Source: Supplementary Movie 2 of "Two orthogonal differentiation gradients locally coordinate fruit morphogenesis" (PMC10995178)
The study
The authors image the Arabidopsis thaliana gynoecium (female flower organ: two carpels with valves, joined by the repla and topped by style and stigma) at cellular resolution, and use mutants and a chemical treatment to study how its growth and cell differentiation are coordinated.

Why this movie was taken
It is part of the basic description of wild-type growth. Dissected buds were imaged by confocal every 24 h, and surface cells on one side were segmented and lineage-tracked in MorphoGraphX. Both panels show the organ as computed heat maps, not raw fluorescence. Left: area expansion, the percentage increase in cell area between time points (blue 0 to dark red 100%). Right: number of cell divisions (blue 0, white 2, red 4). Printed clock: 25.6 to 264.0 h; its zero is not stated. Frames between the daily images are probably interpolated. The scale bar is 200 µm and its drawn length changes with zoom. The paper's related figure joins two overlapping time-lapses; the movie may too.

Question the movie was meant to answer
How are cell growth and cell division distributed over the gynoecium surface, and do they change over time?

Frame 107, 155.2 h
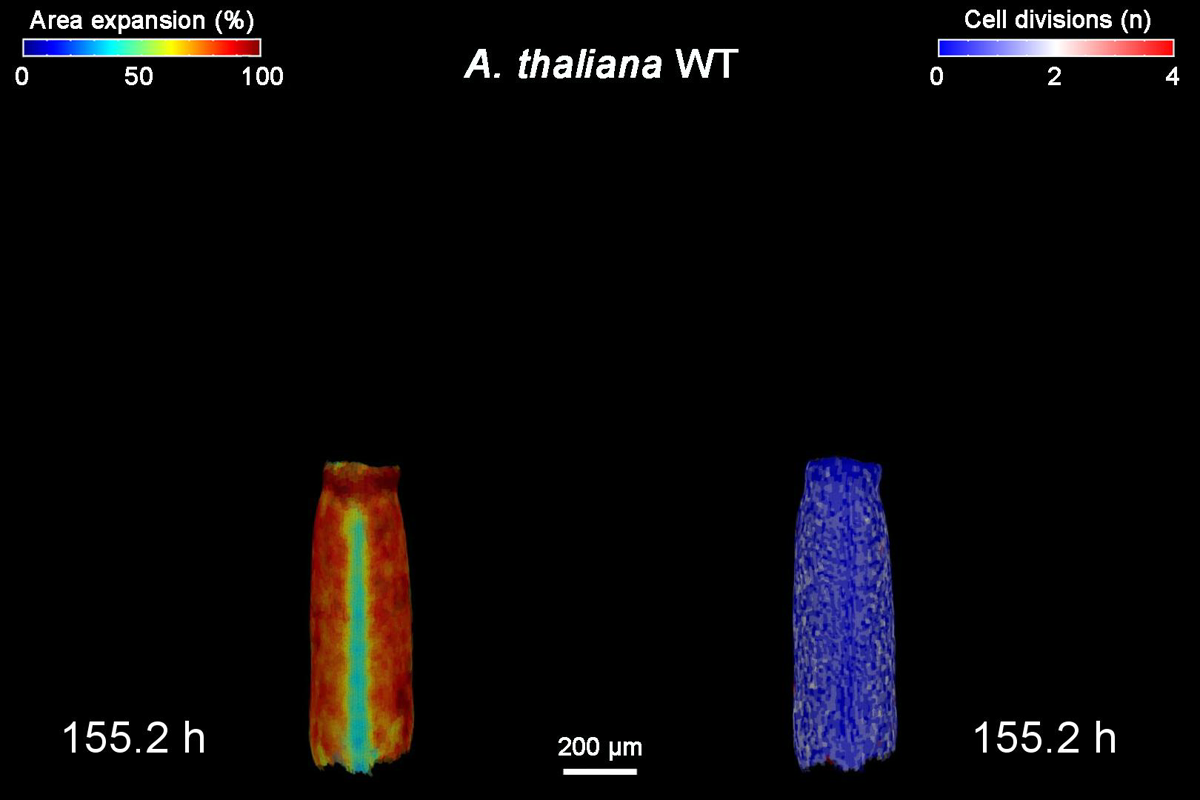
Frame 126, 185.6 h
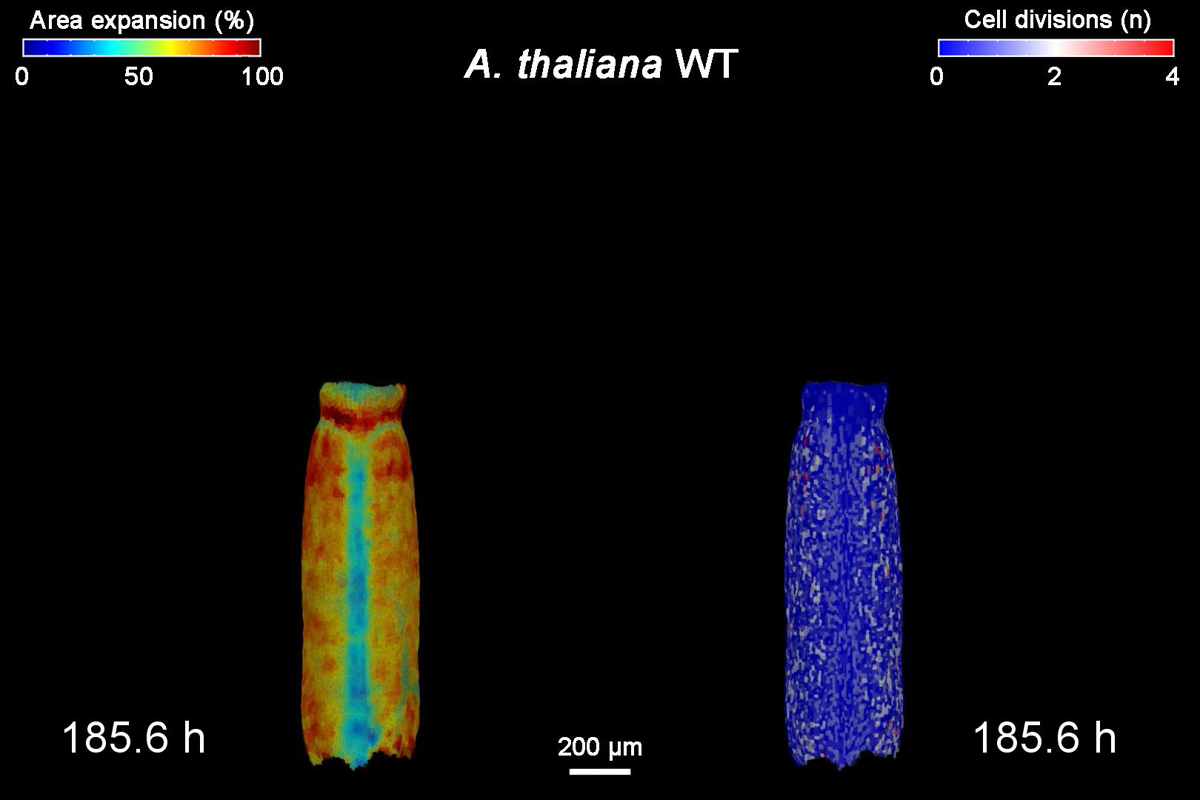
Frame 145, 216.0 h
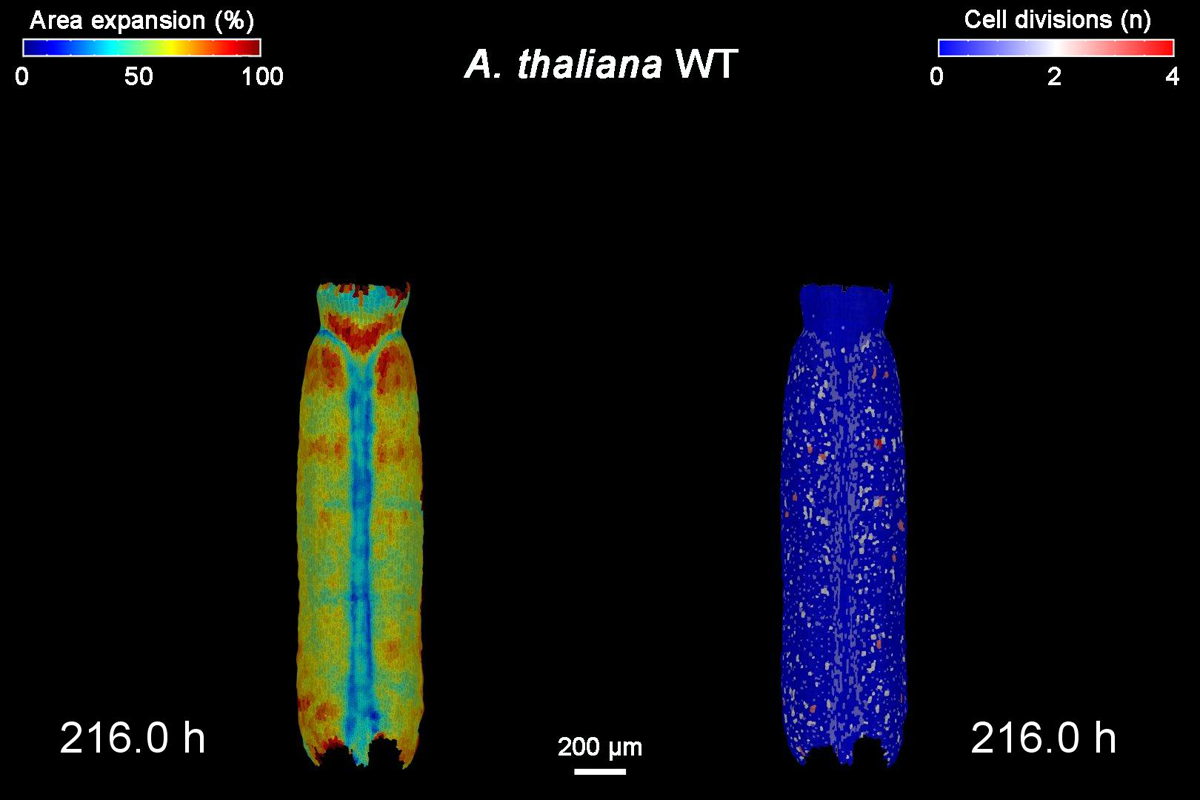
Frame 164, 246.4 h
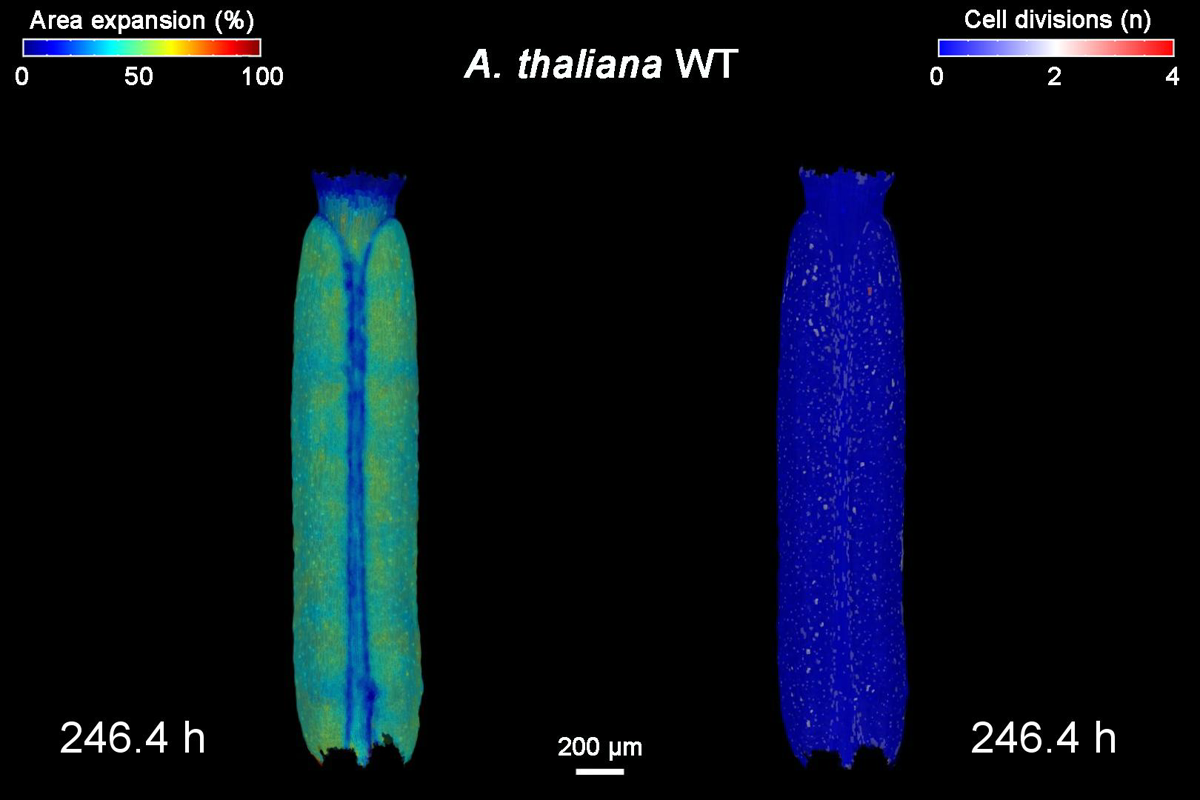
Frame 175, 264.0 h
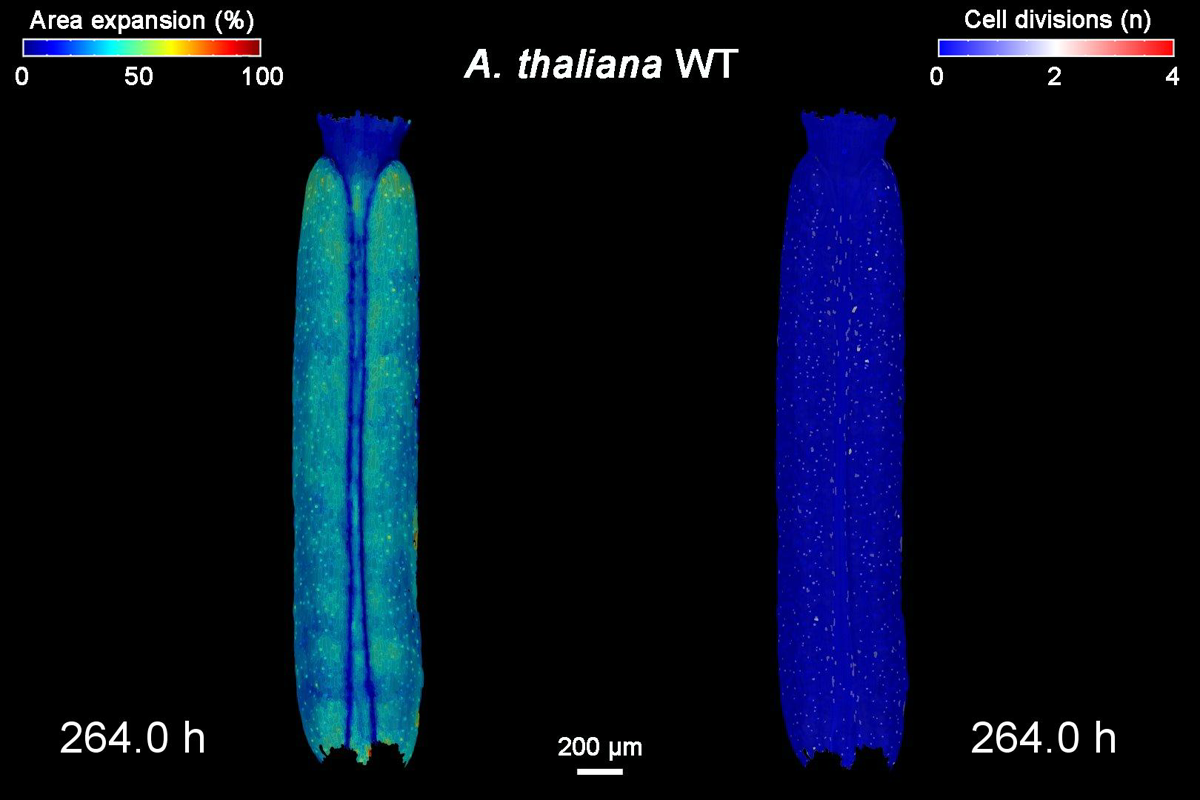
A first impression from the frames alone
Division persists along the slowest-growing lines: a reversal of growth–division coupling. In the 216 h map the stripe edges are among the slowest-expanding tissue but keep two nearly continuous files of dividing cells, while faster valve cells and the stripe core divide less. Daughters there must get smaller. In other work valve margins are narrow files patterned by SHP, IND and related factors, so reductive division may help build the margin before its marked growth arrest. The unusual point is that proliferation lasts longest where area growth is weakest. Margin identity is unmarked.

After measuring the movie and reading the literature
Two edge lines divide late, growing slowly
In the one wild-type Arabidopsis pistil shown, two narrow lines beside the central stripe, possibly the future fruit-opening seams, had for about one day twice the dividing area of the fast-growing sides while growing only about half as much.

The Arabidopsis fruit opens along two valve margins, narrow seams between the valves and the central replum. Do these seams keep dividing while they hardly grow? Identity markers, per-cell counts, division orientation and a second organ are all missing, so this movie can show a pattern but not its cause.

The pattern is real in the one organ shown. At 216 h (11 days after initiation), cells that had divided in the previous day covered 50% and 46% of the left and right stripe edges, 14% of the core and 23% of the valves. The edges beat the core in 24/25 and 23/25 lengthwise blocks and the valve in 22/25 on each side; no equal-width valve window of 50 exceeded 31%. Edge growth was 34-36%, like the core (35%) and below the valve (58%).

It is brief. At 168 h it is absent and the core divides most. At 192 h it is one-sided. At 240 h edges still exceed valves (22/30, 28/30 blocks), but the left edge exceeds the core in only 17/30, and the core, not the edge, is slowest. By 264 h division is nearly over, and the right division peak is off the slow line. The 216 and 240 h files are 62 and 54 um apart, and the 264 h slow lines 52 um, which suggests the same tissue, but no lineage was followed.

The interpretation needs trimming. Counted by cell, the paper's bars give valve and replum similar division at 10-11 days and valves slightly more at 12-13, so 'valves divide less' holds by area, not by cells. Shrinkage is modest: growth against division gives about 0.88 for one day, then 1.04. Edge lines end smallest-celled chiefly because core and valve enlarge.

Best explanation: late division at the valve/replum boundary, probably in or beside the valve margin. Spacing, the small-celled V round the valve tips and an unlabelled file in Fig. 1c support this. Edge replum cells, or innermost valve cells late in the paper's mediolateral gradient, remain possible.

The paper draws the files in Supplementary Fig. 1a but the text read does not describe them, and its plots have no margin class. Movie 1 shows the slow lines, apparently in the same organ. The NPA and crc spt movies end too early and show no divisions, so they test nothing here. Searches found margin genes but no account of this phase; one opened paper places Arabidopsis IND expression in margins after fertilization. The deposited meshes could settle the open points.

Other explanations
1. Edge replum cells, not margin (about 15%). For: replum as a class divides as often as valve by cell count and stays about 75-85 um2 until 12 DAI (Supp. Fig. 1c,d). Against: file separation resembles that of the 264 h slow lines, which curve round the valve tips.
2. Innermost valve cells, merely late in the paper's mediolateral differentiation gradient (about 15% alone; compatible with margin identity as a contributor). For: the division peak lies 7-8 um outside the growth minimum, and valve division falls gradually outwards on the right. Against: sharp rise at the files; growth there is replum-like.
3. Display artefact (area weighting, cross-fading, chance runs; below 5% for existence at 216 h). Area weighting does understate valve division, because its dividing stomatal-lineage cells are small (inference from Supp. Fig. 1h), so the edge/valve ratio is less safe than the edge/core ratio, where both are small-celled.
4. Over-splitting of narrow cells or parent-link error (about 5%). Against: both sides, 22-24 of 25 blocks. Segmentation was manually curated and parent links were manual, so this cannot be excluded from the movie.

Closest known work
Nearest that I opened: PMC10995178 (source). Same data; the files are drawn in Supp. Fig. 1a but not described or counted in what I read. Left as new: the measurement of an edge-specific excess at 10-11 DAI with replum-like growth.
PMC6428689 (Capsella IND, opened at passages): IND is needed for valve margins; Arabidopsis IND described as margin-specific after fertilization. Passages read do not address margin division timing.
PMC12718050 (Brassicaceae/Papaveraceae dehiscence, opened; only the abstract passage returned): FUL linked to valve division, SHP/IND/ALC to the dehiscence zone.
PMC11233295 (CYCD3 in gynoecium, opened at passages): D3 cyclins in proliferative medial and lateral tissues; no margin-file statement found.
PMC11723901 and PMC5650620 (SHP2 in valve margin): abstracts only.
Recalled, not found in the open collection and not tested: Wu et al. 2006 on IND and unequal divisions in the fruit. PMC3229140 not available.

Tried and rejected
The first panel overlay used a wrong shift range and a centre finder failed; redone in a check. Valve-window null gave nan at 144 and 168 h, so it covers 192-264 h only. The growth-minimum finder returns the core at 192 and 240 h, so slow-line separations were used only at 216 and 264 h. Division-peak positions at 192 h (-28, +41 um) and 264 h (-39, +39 um) are poorly defined or off the slow lines. My earlier use of the NPA and crc spt movies as absence controls is withdrawn: they end too early and show growth only. Division orientation and cell area could not be measured in the movie; Supp. Fig. 1b was read by eye. Six literature searches found no paper on division timing in the margin file; the key older papers are outside the open collection, so absence is weak evidence.

